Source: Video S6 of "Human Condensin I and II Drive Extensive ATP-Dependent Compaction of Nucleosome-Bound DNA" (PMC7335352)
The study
The authors purify the two human condensin complexes from insect cells and use single-molecule fluorescence imaging, together with biochemistry and electron microscopy, to ask how they act on naked and nucleosome-bound DNA.

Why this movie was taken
It belongs to the U-shaped DNA assay. There are no cells. A single lambda-phage DNA molecule (48.5 kb), stained along its length with YOYO-1, is anchored by both ends to a lipid bilayer at a chromium barrier; buffer flow stretches it into a U. The anchored side appears to be at the top (inferred). Unlabelled, wild-type human condensin II is flowed in; it is not visible. In this assay ATP is supplied at 4 mM, at 37°C. There is one panel, and only the DNA dye is seen, in false colour (apparently blue low, red high). TIRF microscopy; pixels are 0.267 µm. Scale bar 1 µm. A clock in seconds is printed, reading 1376 s at the end.

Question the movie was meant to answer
Do the shape of the DNA and the distribution of its signal change over time, and if so, how does each arm of the U behave?

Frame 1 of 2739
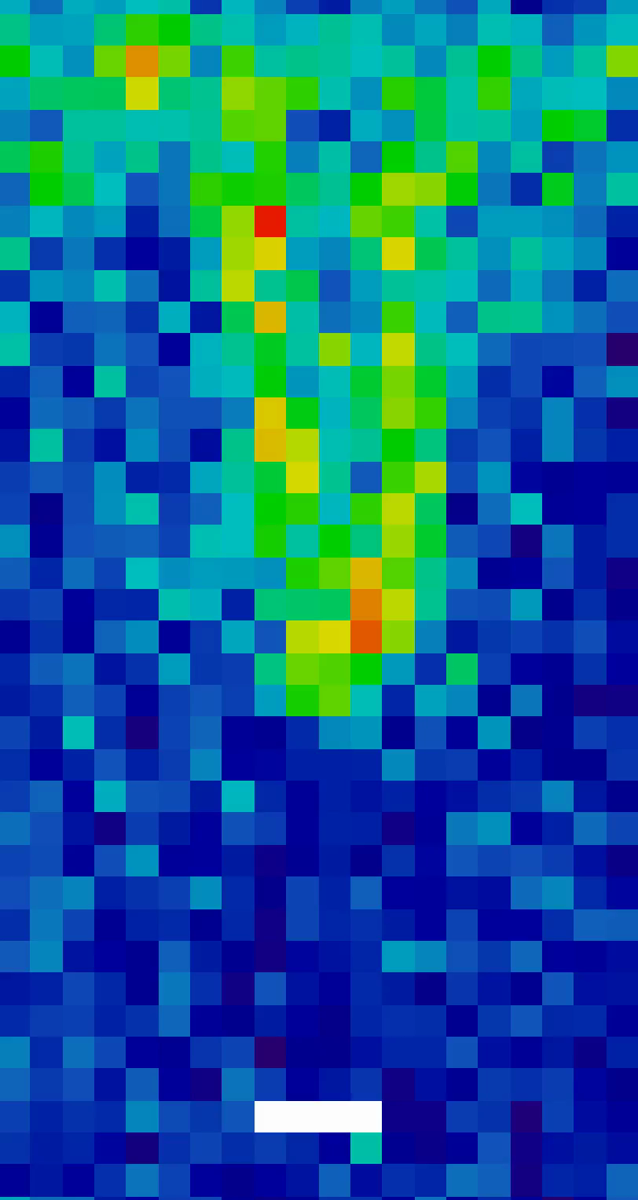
A single 48.5 kb lambda DNA is tethered by both ends at a chromium barrier, and buffer flow pulls its middle away into a U. Condensin II is an SMC complex: its SMC2-SMC4 ATPase heads, kleisin and HEAT-repeat subunits together grip DNA. Other single-molecule work shows that condensins can use ATP to reel DNA into a growing loop. Here the complex is invisible, so its action must be read from the YOYO-1 signal, which roughly reports how much DNA lies at each place. A loop gathered in one arm should appear as a local concentration of dye while the U shortens; reeling from one side or both would draw on the arms differently.

At the start the DNA is still extended: two separate arms, about 1 µm apart, run to a rounded bend. The U reaches roughly 5 µm, against about 8 µm for half the relaxed contour, so the molecule has slack that a motor could take up. Dye is spread along both arms, with patchy brighter spots. The strongest patch near the bend probably reflects low tension there, where DNA is least stretched by flow, or noise and thermal motion; one frame cannot exclude early compaction.

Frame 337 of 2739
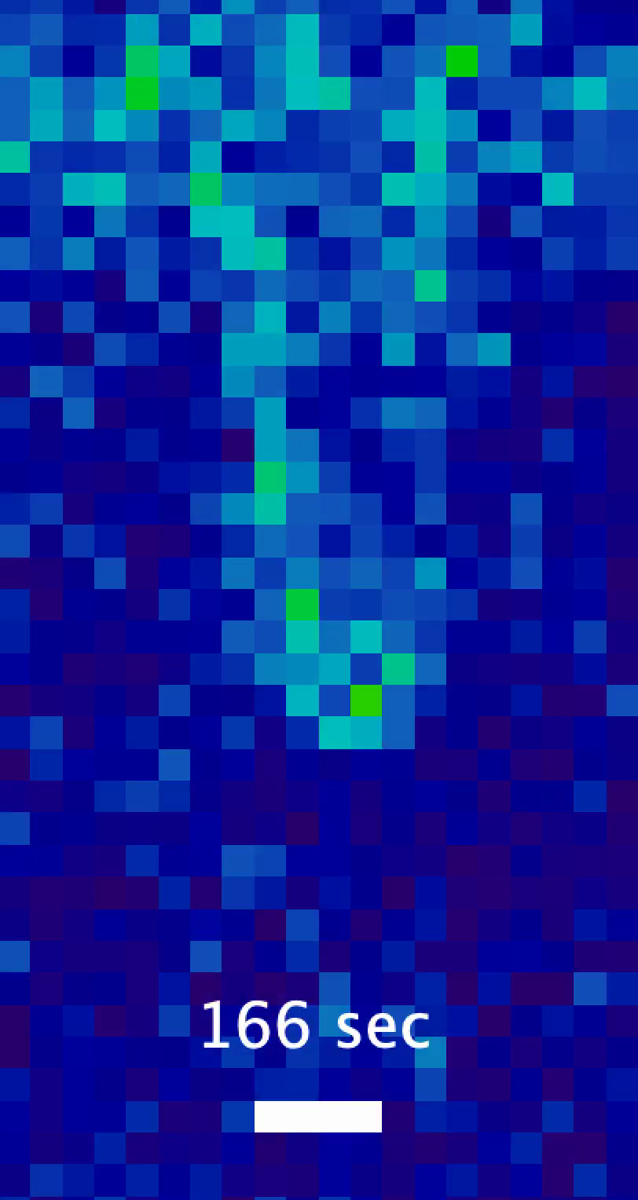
Over the first 166 s the DNA has not been lastingly compacted: its typical reach into the flow falls by only about 0.2 to 0.3 µm, and the 166 s image still reaches about as far as the first, with two arms and no persistent spot growing in either. Condensin II may not yet have loaded, or it may hold loops too small or short-lived to resolve.

The bend is repeatedly the densest part, without lasting shortening, which favours the earlier low-tension reading over early compaction. In flow, tension falls from the anchors to the bend, so the DNA there coils and fluctuates most. At 138 s the bend gathered strong dye signal and pulled back by roughly half a micrometre, but by 166 s it was extended again. That is probably a thermal recoil or a brief approach to the bilayer, where TIRF excitation is stronger; a loop that slipped cannot be excluded.

YOYO-1 signal has faded overall, probably through bleaching or dye loss, so the patchy, faint lower right arm does not show that DNA was taken from it.

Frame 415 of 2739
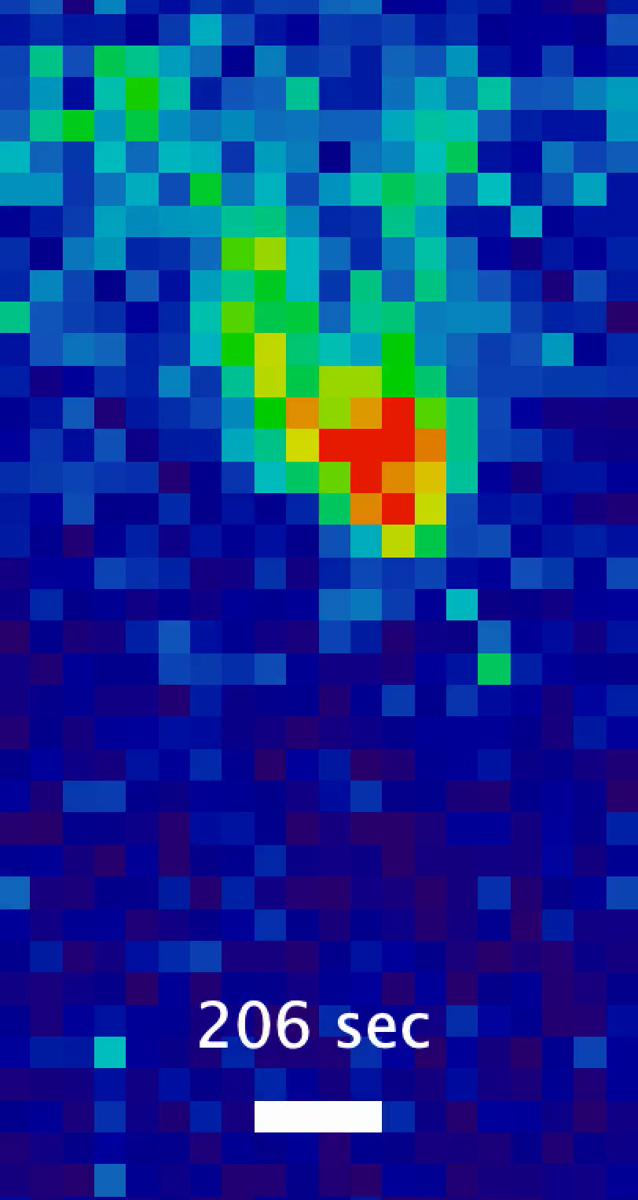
The DNA is now being gathered toward its bend, and this is the first strong candidate for compaction by condensin II. The U pulls back slightly by 172 s and partly re-extends. It then still reaches about as far as before at 196 to 200 s, although dye is already concentrated at the bend. By 206 s it is about 1.3 to 1.6 µm shorter than at 166 s, and nearly all of that loss falls within the last 6 s. This is a larger retraction than at 138 s.

A loop reeled in near the bend, where low tension least opposes the motor, would explain shortening and a dense cluster together. If all of it were reeling, roughly 10 kb would have been taken up in 6 s, faster than the order of 1 kb/s measured for loop-extruding SMC complexes (PMC7295573), so recoil of slack DNA probably adds to it. The cluster lies toward the right arm, but both arms still reach it and the lower left arm has also brightened, so neither arm clearly supplies the DNA. A large recoil, weaker flow or approach to the TIRF surface remains possible; persistence will be the test.

Signal rising again in the arms shows the earlier fading was not bleaching or dye loss alone.

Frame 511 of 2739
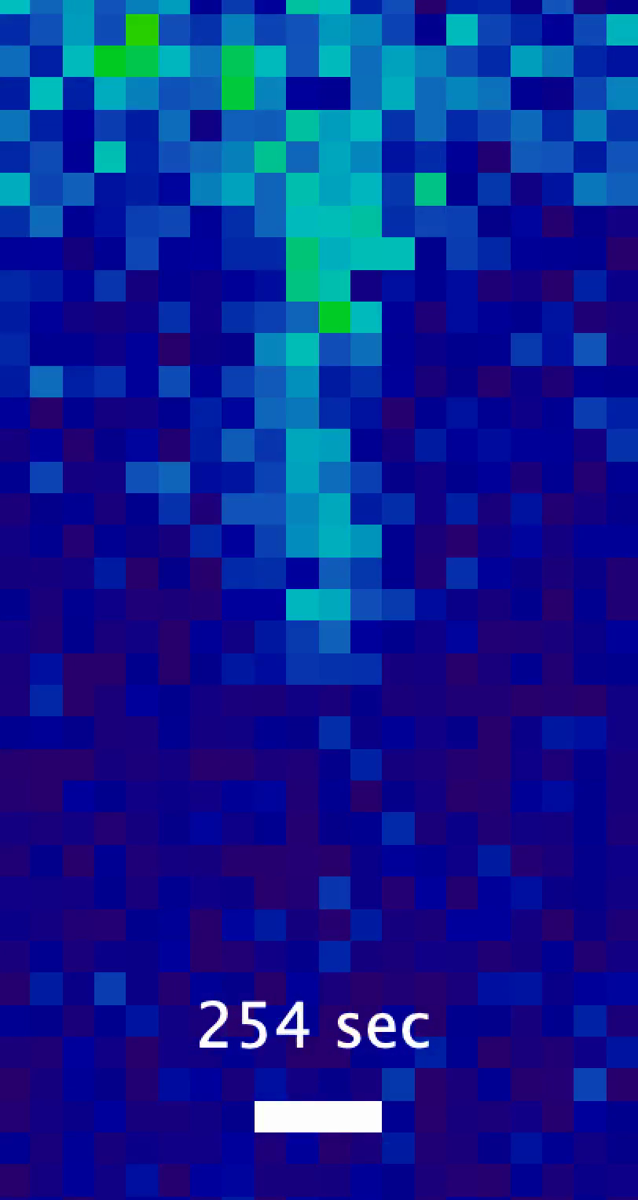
The DNA first gathers further, then opens into a different shape: two short arms converging on a single line, as expected if condensin II holds a loop that flow stretches downstream. By 214 s the U is about 0.5 µm shorter and dye is packed into one cluster joined to both arms. It lasts until about 228 s, so it outlives the 138 s recoil. By 238 s the DNA has lengthened again by about 1.5 µm, but without reopening into the wide U. Both arms meet partway and continue as one strand-like stem, still dense at 246 s.

The cluster may have been a loop coiled near the bend that flow then pulled out, with its two strands too close to resolve. Zipping of the arms by bridging complexes, or slippage of a loop with the arms drifting together, would look similar. By 254 s the stem is much fainter at nearly equal length, probably because it moved out of the TIRF field. Which arm supplied the DNA is still unclear.

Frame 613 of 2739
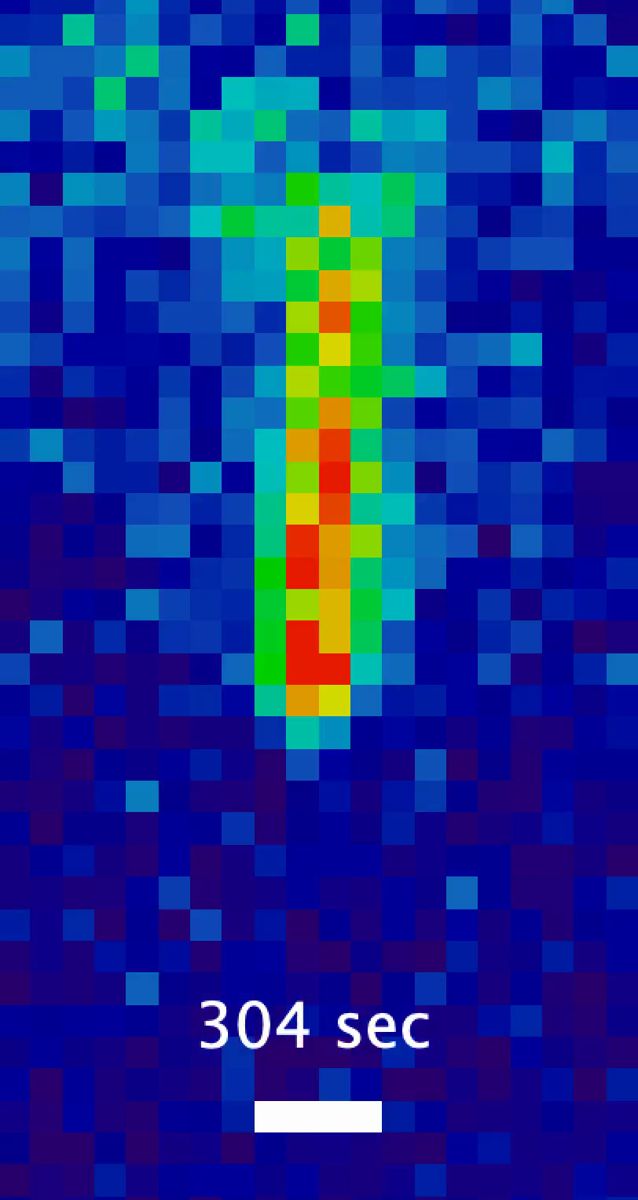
The paired state is being maintained: for about 50 s the DNA has stayed as one stem joined to faint arms near the anchors, never reopening into the wide U. That persistence makes a loop or arm-bridging held by condensin II more likely than slack arms drifting together. Loss of one anchor is unlikely so far, because dye still leads from the top of the stem toward both sides of the barrier, and the stem hangs midway between the two original arm positions.

The stem is flexible. It recoils by about 1.3 µm, reaching its shortest near 286 s, and is pulled out again by about 300 s. Such reversals fit a loop coiling and being pulled straight by flow better than steady reeling. The stem's dye signal returns, supporting the earlier view that the dimming at 254 s was movement out of the TIRF field rather than DNA loss.

A new dyed object enters at 302 s: a compact spot over 1 µm beyond the stem's tip and off its axis, where nothing was visible at 300 s. Two seconds later the spot is gone as a separate body and the stem looks about 1 µm longer, so the apparent lengthening at 304 s is probably this object overlapping the tip. Neither arm shortens clearly enough to be named the supplier.

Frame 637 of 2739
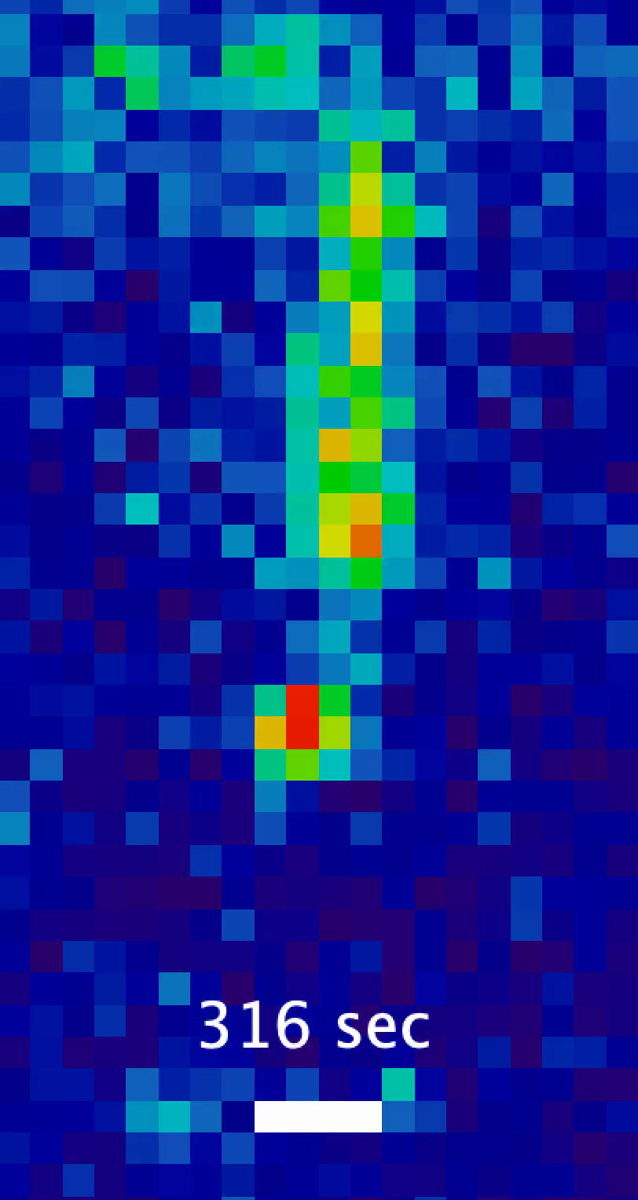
The DNA stem is joined by a separate compact cluster that probably did not bud from it. The cluster was already visible alone, downstream of the stem, at 302 s; at 306 s a similar knot sits against the side of the stem's tip; by 310 s it lies just beyond the tip, where it stays to 316 s with a gap of about 1 µm. It could be a dyed DNA fragment brought in by the flow and caught near the tip, or DNA on an unseen tether. Other faint dyed spots pass farther downstream at 312 to 314 s, so fragments are present in the flow.

The cluster shifts by 1 to 2 µm between images, once against the flow. If it is one object throughout, it is flexibly linked to something; it could also be two successive fragments. Faint dye sometimes bridges the gap to the stem, so contact is possible, but the stem loses no dye when the cluster appears, which argues against condensin II having moved stem DNA into it.

The stem itself has pulled back from its apparent length at 304 s and is dense from 306 to 314 s. It dims abruptly at 316 s without a brighter cluster, probably by lifting out of the TIRF field. It remains one paired or looped structure, and neither arm can be named the supplier.

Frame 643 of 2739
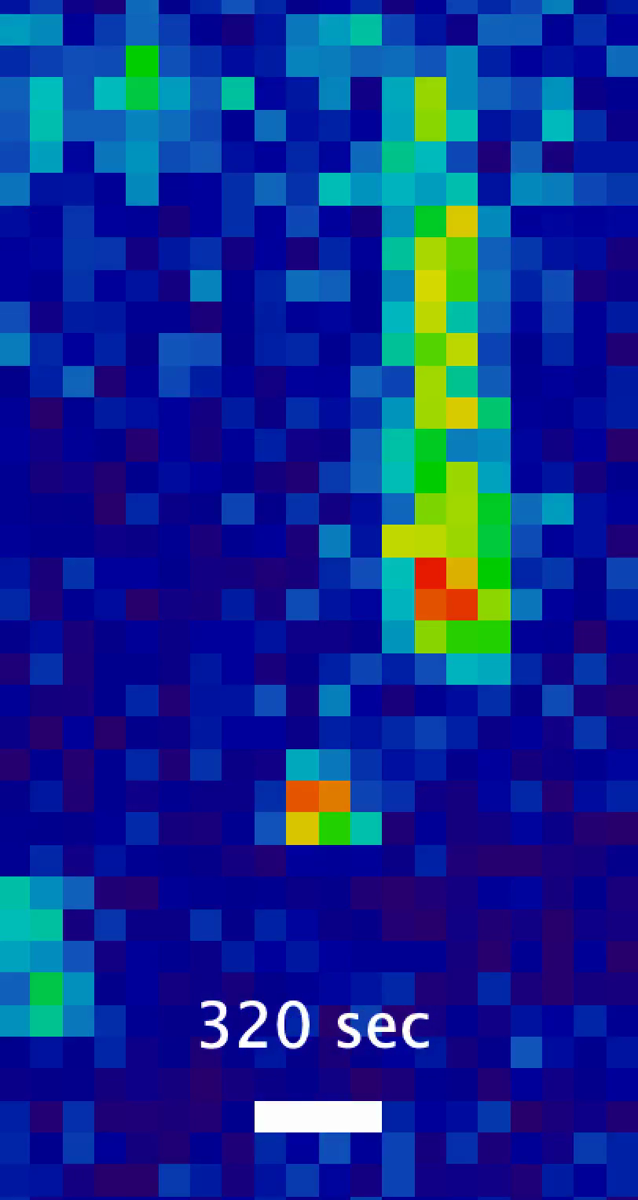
The DNA abruptly changes how it hangs: within about 4 s the whole stem swings sideways by roughly 0.7 to 0.9 µm, from midway between the two original arms onto the line of the right arm. Single-strand-like dye now runs from the top of the stem to the right side of the barrier, and the short left arm that still led to the stem at 304 to 316 s is no longer visible. The pull from the left has probably been lost, by release of the left anchor, a break in the left arm, or slippage. The left arm's DNA could also have been drawn into the compacted part, as one-sided reeling by condensin II would do, but no progressive shortening of that arm is seen. The stem stays paired or compacted and its tip is denser, even though a DNA held at one end only could stretch much farther, so something still holds it folded.

The tip also extends downstream by about 0.6 µm. The compact cluster moves about 0.6 µm downstream but hardly sideways, leaving it out of line with the stem with no clear dye bridging the gap. It does not follow the stem, so no taut link joins them, and a separate fragment is more plausible, especially as another faint dyed object appears at the field edge.

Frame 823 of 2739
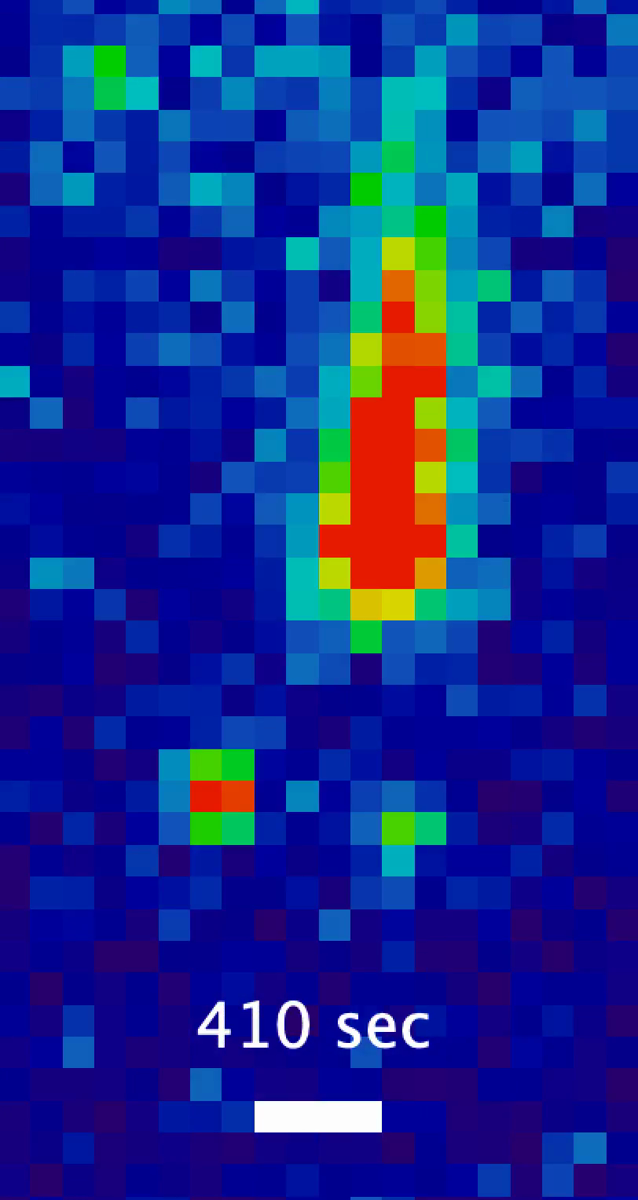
The DNA now hangs from the right side only. From 320 s on the stem stays on the right arm's line, about 0.7 µm from where it hung before, and left-arm signal near the barrier is at background throughout. The left arm was therefore released, broken or taken up, and the change was not a passing swing. The dye patch at the left of the barrier is probably not its remnant: it lies about 0.8 µm outside the place where the left arm met the barrier, has been there since the first image, and did not change when the arm disappeared.

The stem comes to carry most of its visible dye in its downstream part, but it barely shortens: the tip at 410 s is only about 0.3 µm nearer the anchors than at 320 s. The upstream third is faint from 364 s, as expected if stretched, thin DNA leads into a looped or coiled mass held by condensin II. The mass does not grow steadily, since a dense patch high in the stem at 350 s is gone by 364 s.

The strong brightening in the last 14 s is too abrupt to read as DNA gain alone; the stem probably moves closer to the surface. The separate cluster does not brighten and dim with the stem, so a shared focus change is not the main cause. It stays downstream for 90 s without being swept away; dye bridges it to the stem in one image at 334 s but not persistently. A tethered or membrane-held piece fits better than a freely drifting one.

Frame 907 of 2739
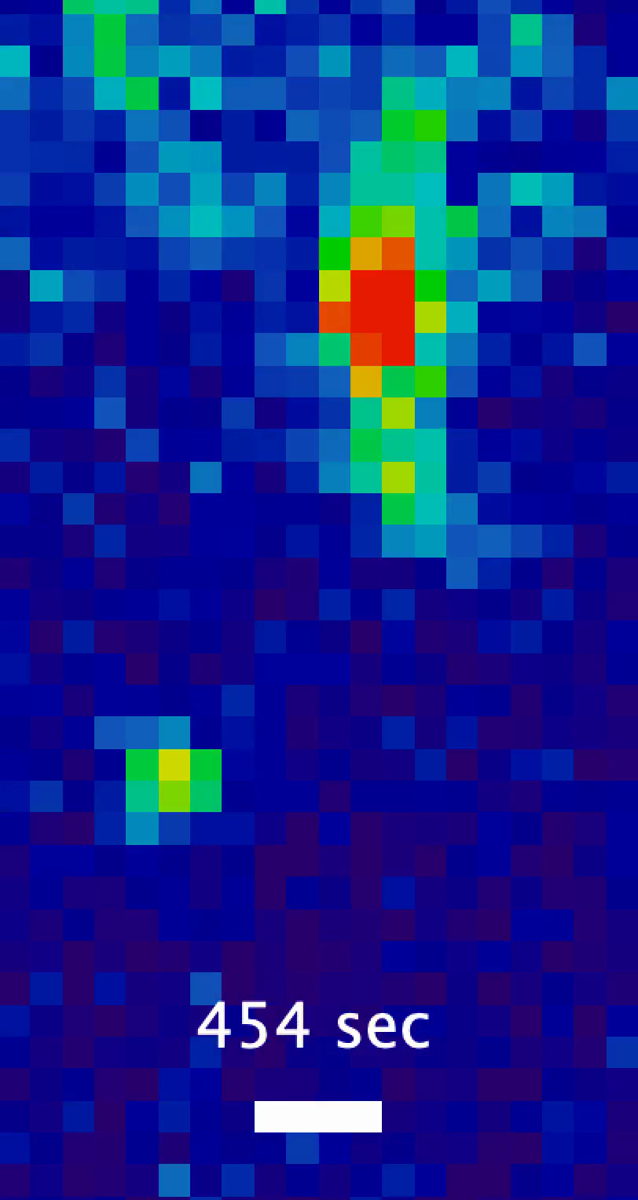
The DNA is gathering again, this time nearer the anchors, after holding its length for most of the interval. At 440 s the stem carries two dense patches. By 446 s its tip has pulled back by about 1 µm, and the dye sits in one compact mass. By 454 s that mass lies still farther upstream, with a thinner tail extending about 1.5 µm beyond it. Condensin II may be holding coiled DNA at or near the base of a loop, with the rest of the loop stretched downstream by flow. The abrupt retraction could equally be slack DNA recoiling, so steady reeling is not shown. With only the right-side connection visible, the retracting DNA could be a molecule held at one end.

Faint, broken dye on the left side at 450 to 454 s does not stand out from the fluctuating glow of the barrier and is not repeated, so it does not show that a left arm is still attached.

The separate cluster does not follow the retracting tip, so no taut tether links them. Membrane-held DNA is now the likelier reading.

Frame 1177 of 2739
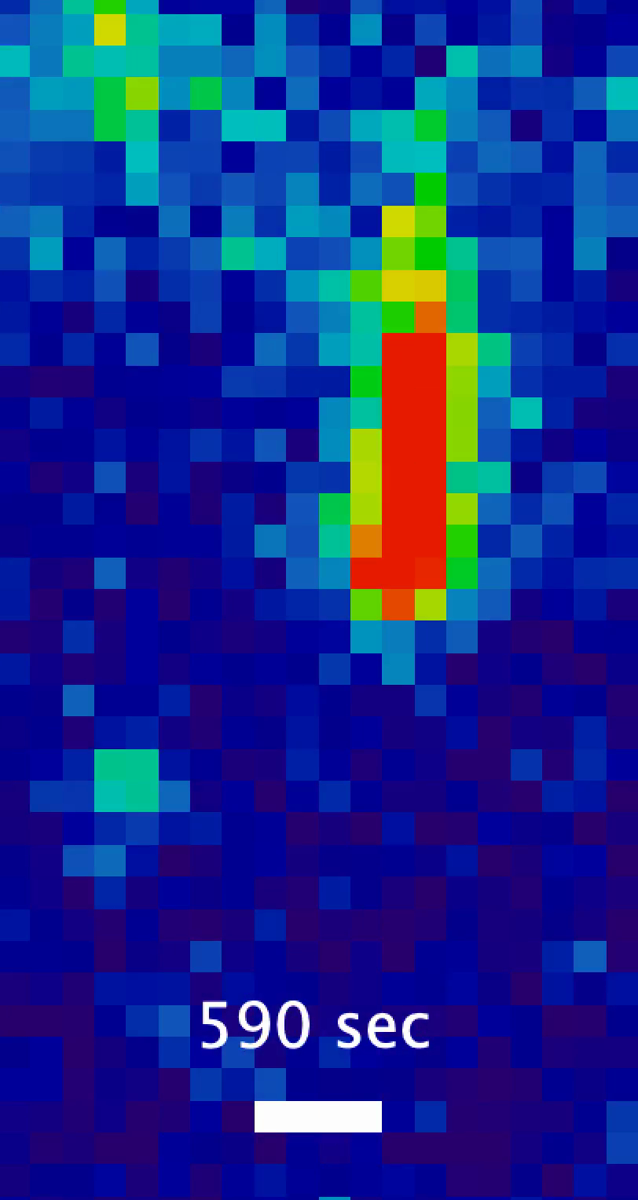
The DNA settles into a stable, elongated compacted state. By 476 s the short mass and thin tail of 454 s have become one dense rod about 2 µm long, and it persists to 590 s. This is the most durable state so far and fits a loop or bundle held by condensin II, with strands lying side by side along the flow. Earlier recoils lasted only seconds, so random coiling alone is now less likely.

The rod does not keep shortening. Its tip creeps about 0.8 µm downstream, mostly after 476 s, while thinner DNA still joins it to the right anchor side. Condensin II may be holding rather than reeling, perhaps because tension in the remaining DNA stalls it, as in other SMC work.

The rod's dye signal rises well above 454 s without a matching rise in the separate cluster, so a shared focus change explains it poorly. DNA gain or local approach to the surface could. No left arm is visible: the fixed dye patch at the left of the barrier persists, but the space between it and the stem stays at background, so any feeding could come only along the right-side connection or from DNA already gathered.

